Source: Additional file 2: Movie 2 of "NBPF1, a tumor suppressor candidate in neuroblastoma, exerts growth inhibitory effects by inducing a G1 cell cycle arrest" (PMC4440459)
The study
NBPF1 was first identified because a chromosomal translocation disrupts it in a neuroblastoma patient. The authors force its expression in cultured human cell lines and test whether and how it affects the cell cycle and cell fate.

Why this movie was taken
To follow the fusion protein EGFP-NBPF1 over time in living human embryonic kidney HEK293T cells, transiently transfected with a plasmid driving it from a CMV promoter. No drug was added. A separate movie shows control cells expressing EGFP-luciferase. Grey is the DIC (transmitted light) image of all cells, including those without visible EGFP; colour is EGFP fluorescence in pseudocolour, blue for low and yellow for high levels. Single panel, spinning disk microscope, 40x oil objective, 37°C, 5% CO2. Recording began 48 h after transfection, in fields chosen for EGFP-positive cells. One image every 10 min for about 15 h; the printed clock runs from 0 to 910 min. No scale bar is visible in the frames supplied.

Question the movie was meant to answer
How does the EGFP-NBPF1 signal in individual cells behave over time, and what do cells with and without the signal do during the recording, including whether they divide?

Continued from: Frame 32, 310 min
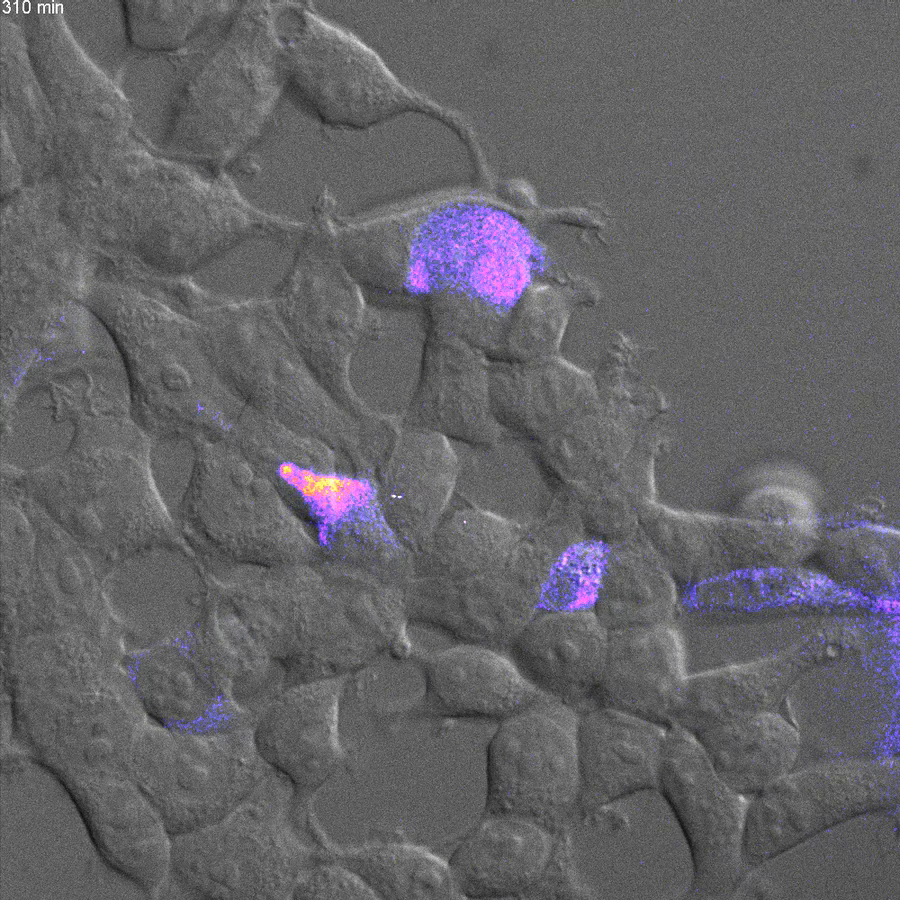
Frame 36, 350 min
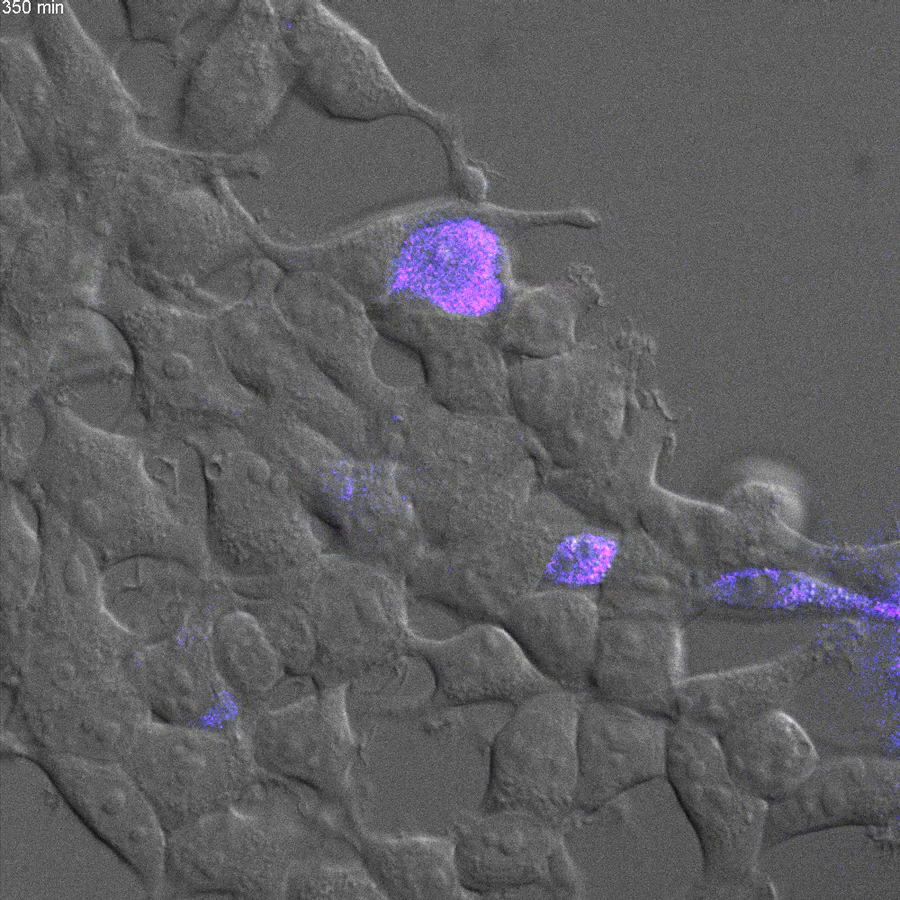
The slender cell probably still holds its EGFP-NBPF1, although nearly all its visible signal disappears between 340 and 350 min. Until then the fusion brightens into a dense wedge, and at 330 min a thin labelled rim encloses a darker area, probably the nucleus. The sudden loss leaves a few speckles and no evident corpse. It resembles the reversible loss at 160 min, and a faint expressor at the opposite edge fades simultaneously, so a focal shift is likelier than degradation. Rupture again remains possible unless signal returns.

The heavily loaded cell spreads its fusion more evenly, with no clear nuclear void, then retracts a small bleb-like protrusion without dividing. The compact weaker expressor becomes diamond-shaped and granular; its smaller outline could reflect contraction, crowding or focus, not necessarily stress.

Unlabelled cells close the gap near the slender cell by spreading their flexible margins. Another, lower in the island, rounds by 340–350 min and carries a vacuole-like ring; it may be entering mitosis or merely loosening its hold. No expressing cell visibly divides.

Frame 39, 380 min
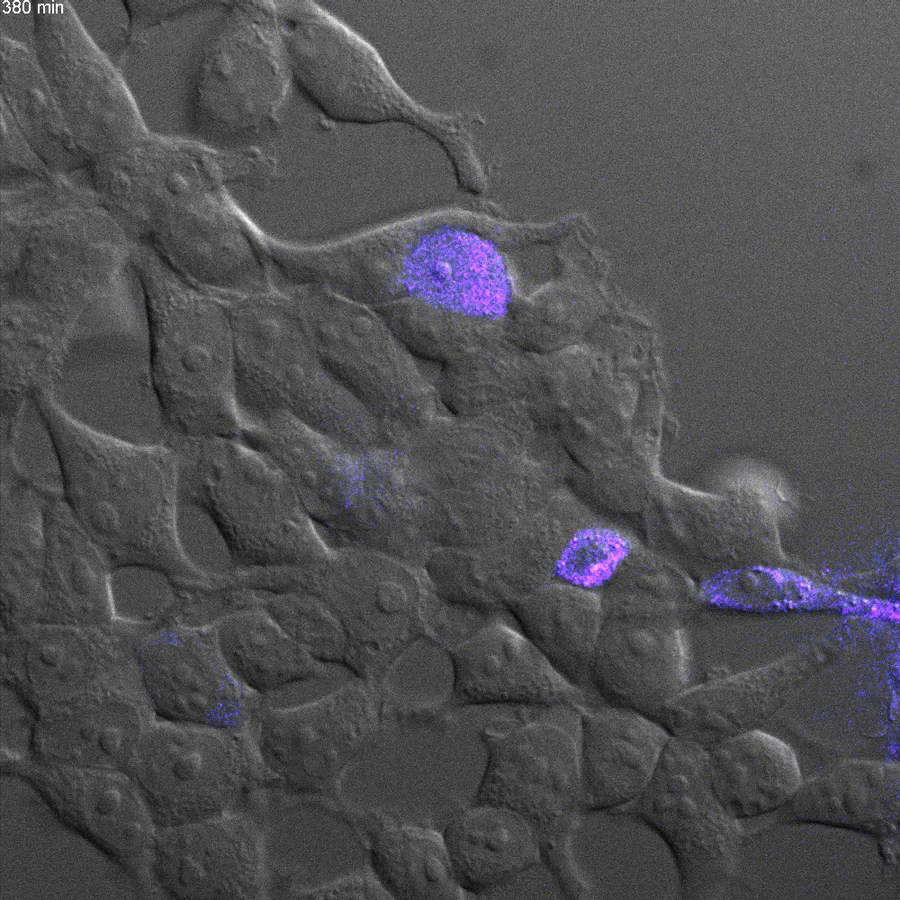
The expressing cells keep EGFP-NBPF1 in different compartments without dividing. As the focal plane reaches nucleoli across the island, the diamond-shaped expressor shows a cytoplasmic ring around a dark centre, and the elongated expressor beside it encloses a dark nucleus, extending the evidence for nuclear exclusion. In the heavily loaded cell the fusion is weaker around a nucleolus-like spot than in the rest of the cell, but leaves no dark void. That fits partial exclusion, with some fusion protein in the nucleus or signal from cytoplasm above and below it.

The loaded cell pushes out a strongly labelled lobe at 360 min and withdraws it by 370 min. Contractile pressure probably drives fusion-rich cytoplasm into a bleb; its quick retraction argues against death.

The slender cell's bright wedge has not returned 30 minutes after its loss, leaving only haze. The faint expressor at the opposite edge stays dark for the same 30 minutes, so a shared focal shift remains the best explanation, with rupture less likely. Unlabelled margin cells ruffle and spread thin sheets beside the loaded cell, with no clear new division.

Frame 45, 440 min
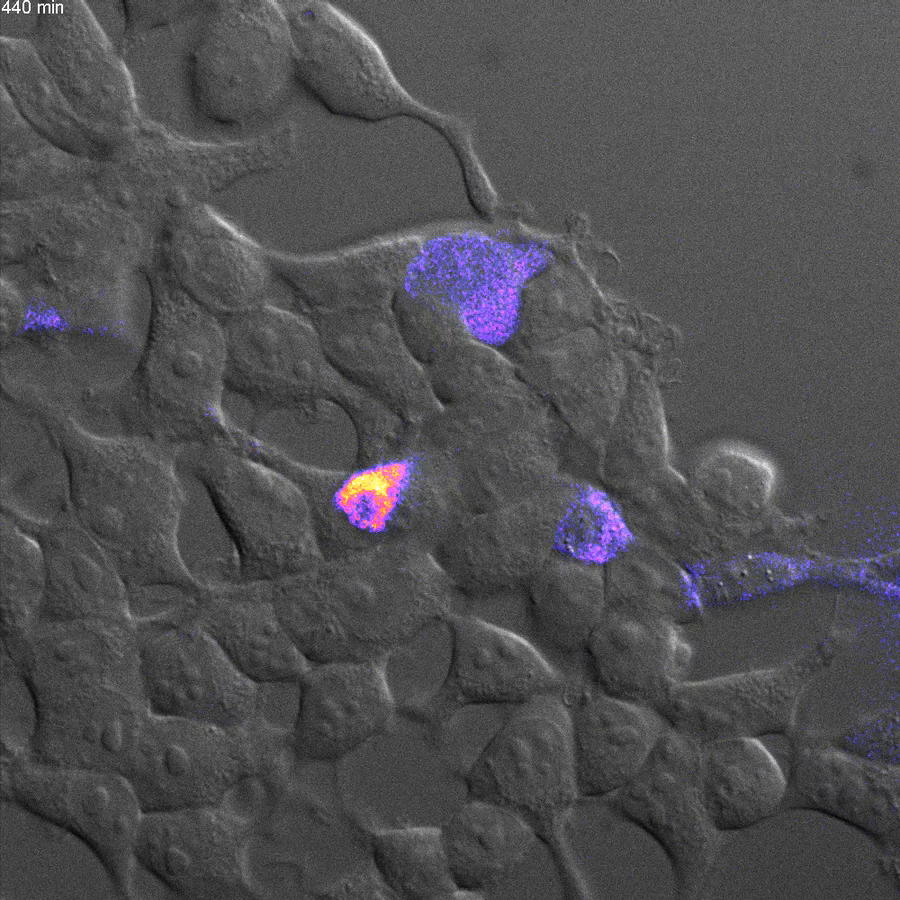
The slender cell has survived and kept its EGFP-NBPF1, so the rupture I left open is wrong. Its signal reappears as a small patch at 390 min and fills a bright wedge by 400 min. It vanishes again at 430 min and is back at full strength by 440 min, now enclosing a small dark area, perhaps nucleus or vacuole. Synthesis and degradation cannot cycle this fast, so the cell probably lies above or below its neighbours and slips out of the thin optical section.

The capped cell behaves differently. It stays flat and attached with its nucleoli in focus, but its ring has thinned steadily since 170 min and by 430–440 min only a few speckles remain. This looks like real loss of visible fusion protein from a living cell, by degradation, dilution or bleaching.

The heavily loaded cell blebs at 390 min, rounds smoothly by 410–420 min, then bulges into three lobes at 430 min. These merge back into one angular cell by 440 min, so contractile blebbing explains them better than cytokinesis. Because this cell overlaps its neighbours, the nucleolus-like spot may belong to one of them.

The diamond-shaped expressor broadens but keeps its cytoplasmic ring around a dark nucleus. No cell, labelled or not, clearly divides here; the lower rounded unlabelled cell remains single about 90 minutes after rounding.

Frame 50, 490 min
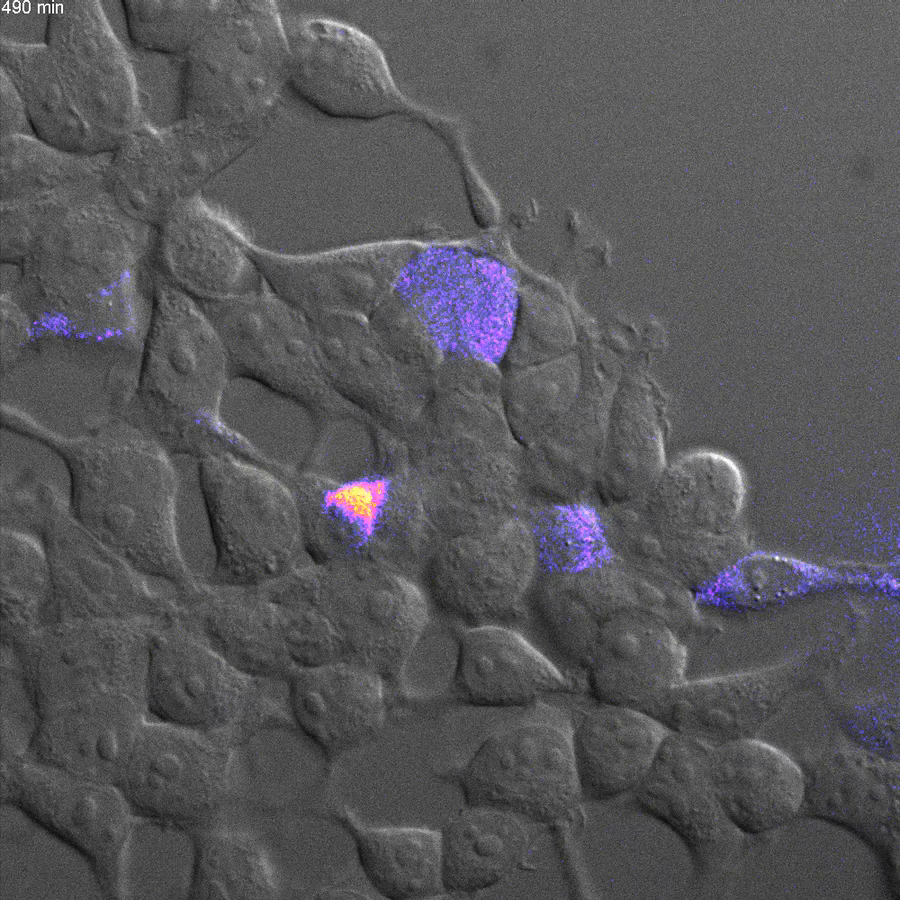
The slender cell still holds its EGFP-NBPF1, and this third dropout strengthens the case that it slips out of the optical section. Only a faint haze remains at 450 and 460 min, a full-strength wedge is back at 470 min, and it shrinks and refills by 490 min. The faint expressor at the opposite edge of the island, the far-side cell, disappears and returns at the same steps, so a shift in focus shared by both cells is likelier than protein turnover. The capped cell, still attached with nucleoli in focus, has lost its last visible signal by 480 min and does not return with them.

The loaded edge cell draws in its pointed side by 460 min and then spreads into a smooth, undivided cell. Its signal is now low and even, much weaker per area than the slender cell's wedge, so "heavily loaded" may no longer describe its concentration.

The diamond-shaped expressor rounds at 450–460 min, keeping a cytoplasmic crescent beside its dark nucleus, then broadens again. This transient compaction is not division. Beside it, an unlabelled cell becomes dome-like from 470 min, and another on the upper margin has rounded by about 460 min; both may be entering mitosis. I see no clear division in either group.

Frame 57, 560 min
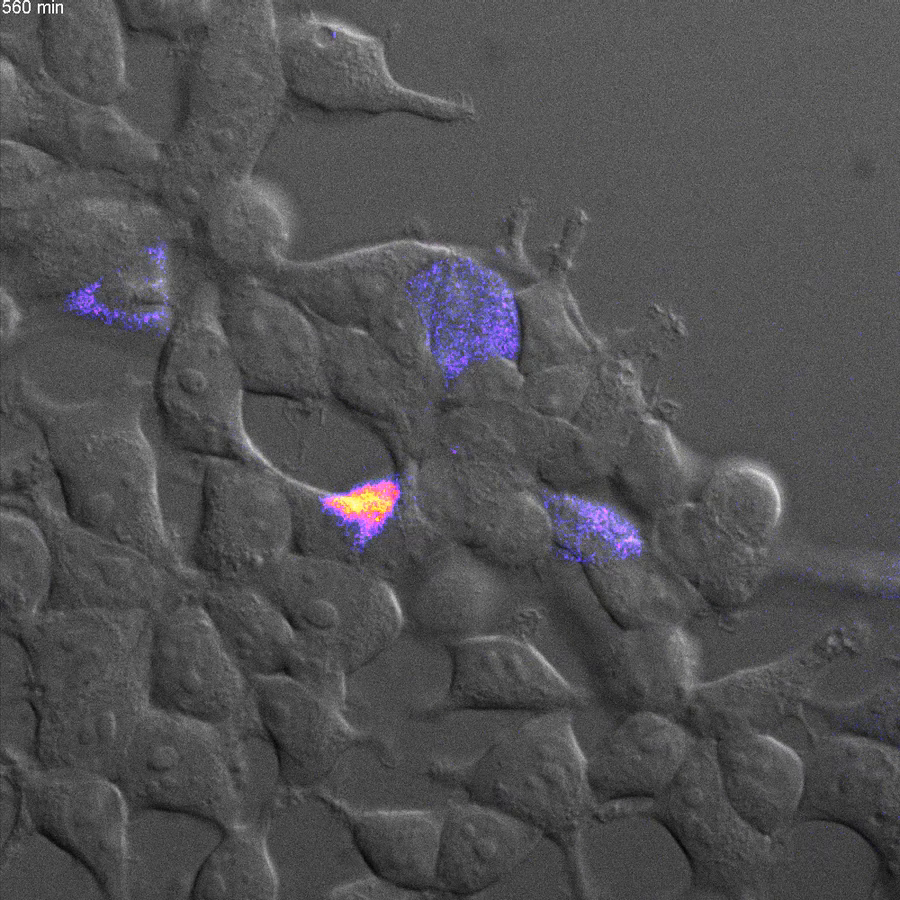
The elongated expressor next to the diamond-shaped cell has probably let go of the island. At 490 min its EGFP-NBPF1 surrounds a dark nucleus, but it shortens by 520 min and by 560 min leaves only a blurred strip. It has probably lifted or slid out of focus; death is not shown. The slender cell drops out again at 520 min, together with the far-side cell, and both are bright again by 540 min, so this is not protein loss.

The other expressors stay undivided. The loaded cell extrudes a labelled bleb at 520 min and reabsorbs it by 540 min, while the diamond-shaped cell compacts and then broadens.

Among unlabelled cells, the one on the upper margin, round since about 460 min, stays single, probably in mitosis. The dome beside the diamond-shaped cell becomes a sphere, then is replaced at 540 min by one sharp and one blurred rounded body, probably daughters at different heights, though no furrow shows. The lower cell that rounded at 340–350 min is still single after more than 200 minutes and shows nucleolus-like spots, so it was probably not in mitosis. An upper cell's long process loses its far contact between 540 and 550 min and recoils, as expected under actomyosin tension.

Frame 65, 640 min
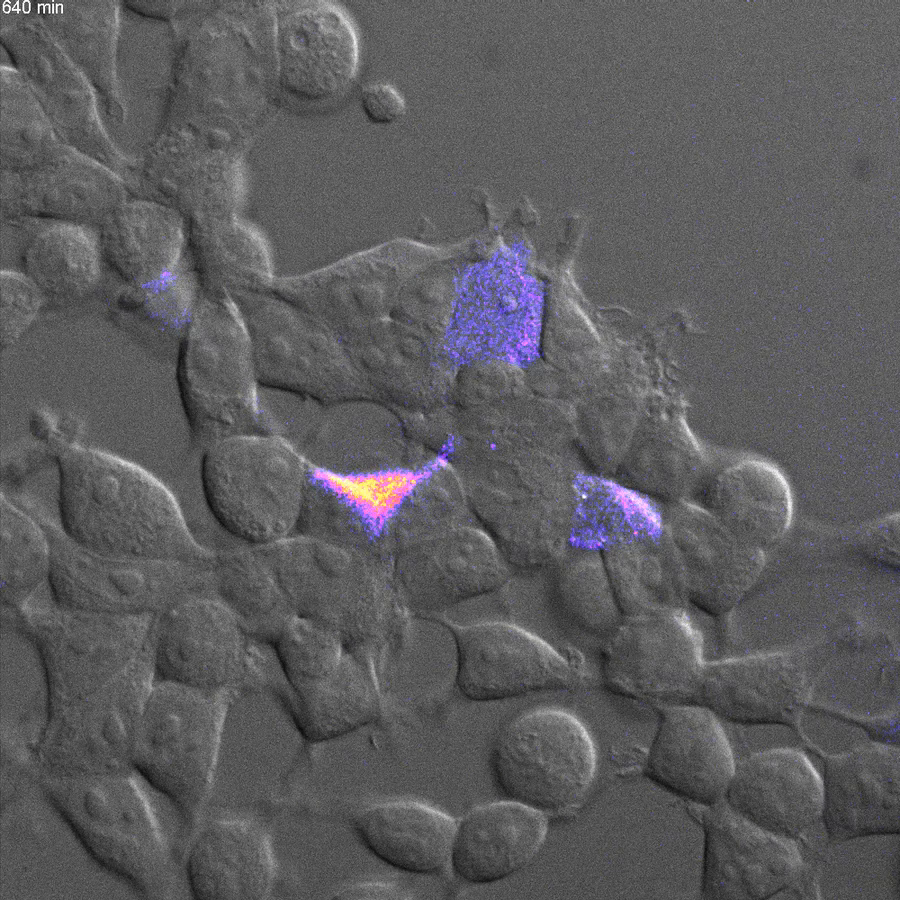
Unlabelled cells keep entering and completing mitosis, while the expressors only change shape. Next to the far-side cell, a flat neighbour rounds into a sphere by 590–600 min, is deeply indented by 630 min and is two smaller rounded cells by 640 min, so it has divided. The upper-margin sphere has probably divided as well: after about 160 minutes of rounding, one sharp and one blurred smaller body replace it at 620–630 min. A polygonal cell low in the island rounds by 590 min and is still single 50 minutes later. The upper cell with the long process becomes a sphere between 610 and 630 min, probably entering mitosis. It rounds so quickly that its process pinches off and beads up as a detached fragment.

The slender cell keeps bright EGFP-NBPF1 at every step and stretches thin labelled processes toward its neighbours. In the loaded cell, the nucleolus-like spot travels with the labelled outline, so it probably belongs to that cell, reversing my earlier doubt. The fusion is somewhat weaker around it but leaves no dark void, which again suggests only partial exclusion. The diamond-shaped cell's fusion crowds along its outer edge, without a furrow.

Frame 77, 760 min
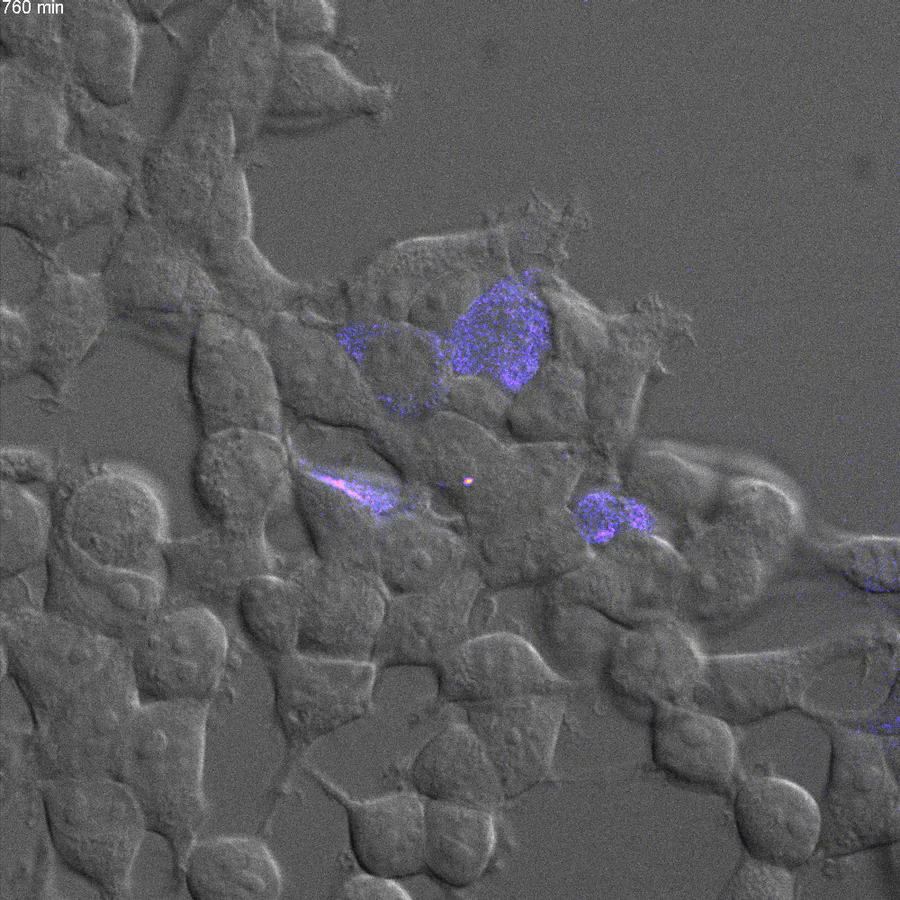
Unlabelled cells keep completing mitosis while the expressors change shape. The low sphere splits at 650 min and is two smaller rounded daughters by 660 min, roughly 70 minutes after rounding; these flatten against neighbours by 760 min. The upper sphere that shed its process divides too: it elongates at 700 min, two smaller bodies replace it at 710 min, one of them briefly blebbing, and both respread by 760 min. Another cell, on the left side of the island, is round from about 670 min and still single at 760 min.

The slender cell's EGFP-NBPF1 dims at 700 min, peaks around 740–750 min and nearly vanishes at 760 min, in step with the far-side cell. As both fade, a weak expressor beside the loaded cell shows fusion around a large dark area, probably its nucleus, so focus explains these swings better than synthesis or loss.

The loaded cell compacts at 700 min and respreads undivided. The diamond-shaped cell keeps its nuclear void until 740 min, then shrinks into two unequal lobes. Without prior mitotic rounding, blebbing or contraction is likelier than cytokinesis, but the next frames must decide.

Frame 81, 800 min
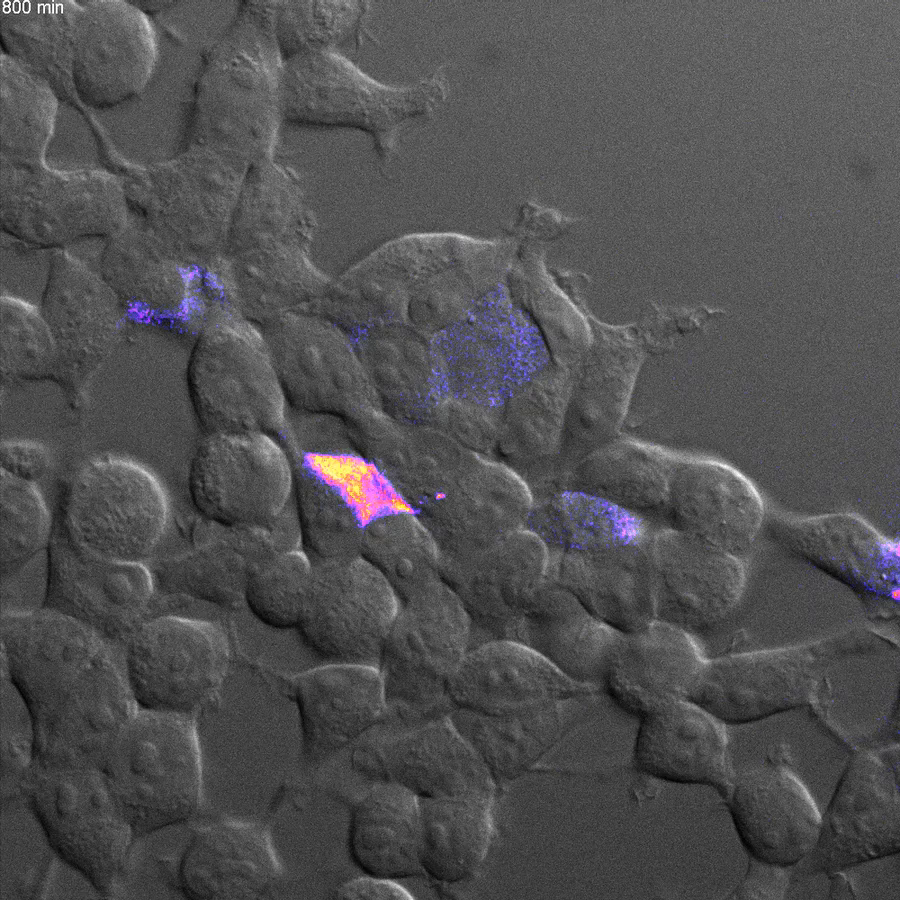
The diamond-shaped expressor did not divide: its two unequal lobes at 760 min merge into one oval cell by 770 min, as expected of a bleb or contraction rather than cytokinesis. It then spreads, and by 800 min its EGFP-NBPF1 is thin across a darker interior and densest at one end, where the cytoplasm is probably crowded.

The slender cell and the far-side cell both return within one 10-minute step, which again fits a focal shift and not synthesis, while the weak expressor's ring fades. A labelled dot lies beyond the slender cell's tip, joined by a broken trail; it is probably the end of a thin process, or a shed piece. The loaded cell flattens and its signal dims, probably because it is thinner, though bleaching or some loss could contribute.

Among unlabelled cells, the sphere on the left is still single about 130 minutes after rounding, compatible with slow mitosis. A cell near the upper left and another between the far-side and slender cells become rounder, possibly entering mitosis. No cell clearly divides.

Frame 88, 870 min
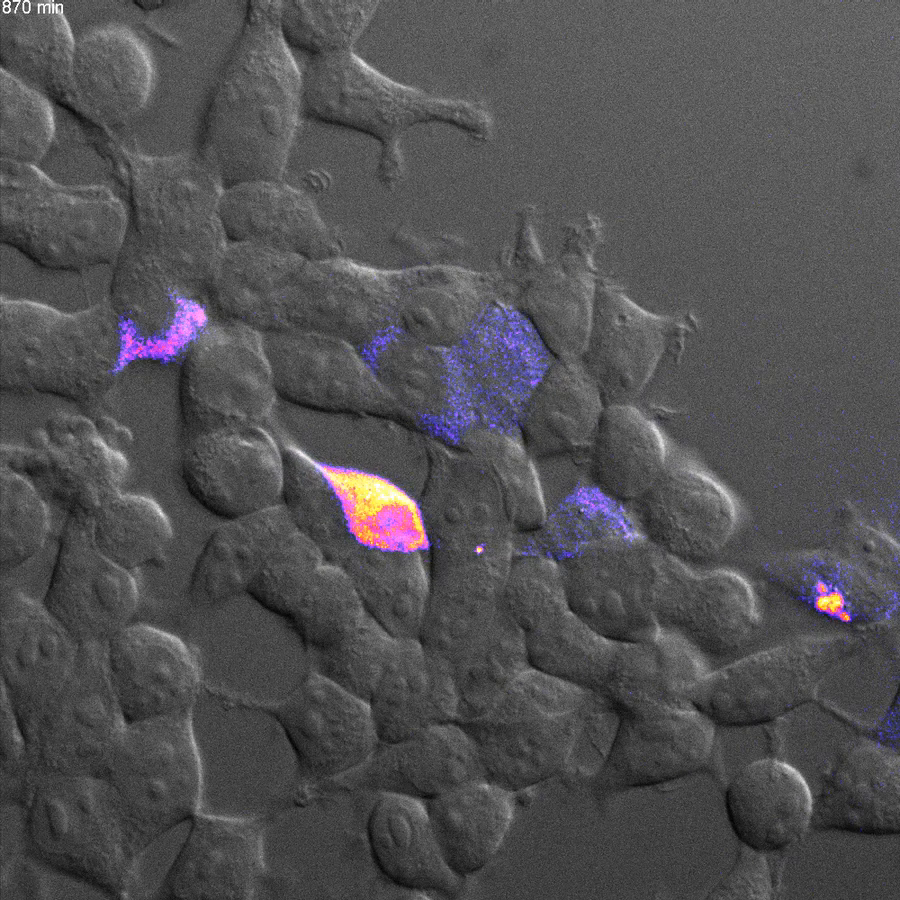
The expressing cells keep their remaining EGFP-NBPF1 without dividing, while one unlabelled cell on the left meets a violent change. Round since about 670 min, it stays single until 850 min, distorts by 860 min and becomes a cluster of blebs by 870 min. After such a long rounding, death during or after failed mitosis is likely, but blebbing during a distorted cytokinesis remains possible. On the opposite margin, near the diamond-shaped expressor, another unlabelled cell becomes a smooth sphere by 820–830 min and is indented at 870 min, probably starting cytokinesis. Two other round cells look less mitotic: the one between the far-side and slender cells contains a large vacuole, and the one low in the island has been round for hours and shows nucleolus-like spots.

The slender cell fills into a teardrop, anchored by a taut process. Its fusion is lower, but not absent, in a rounded area, probably the nucleus. The labelled dot loses its trail and travels with an unlabelled neighbour, favouring a shed piece. The loaded cell recovers only its small dip and stays far dimmer than at the start. A weakly labelled cell entering from the far edge carries clustered bright spots, perhaps aggregates or vesicles.

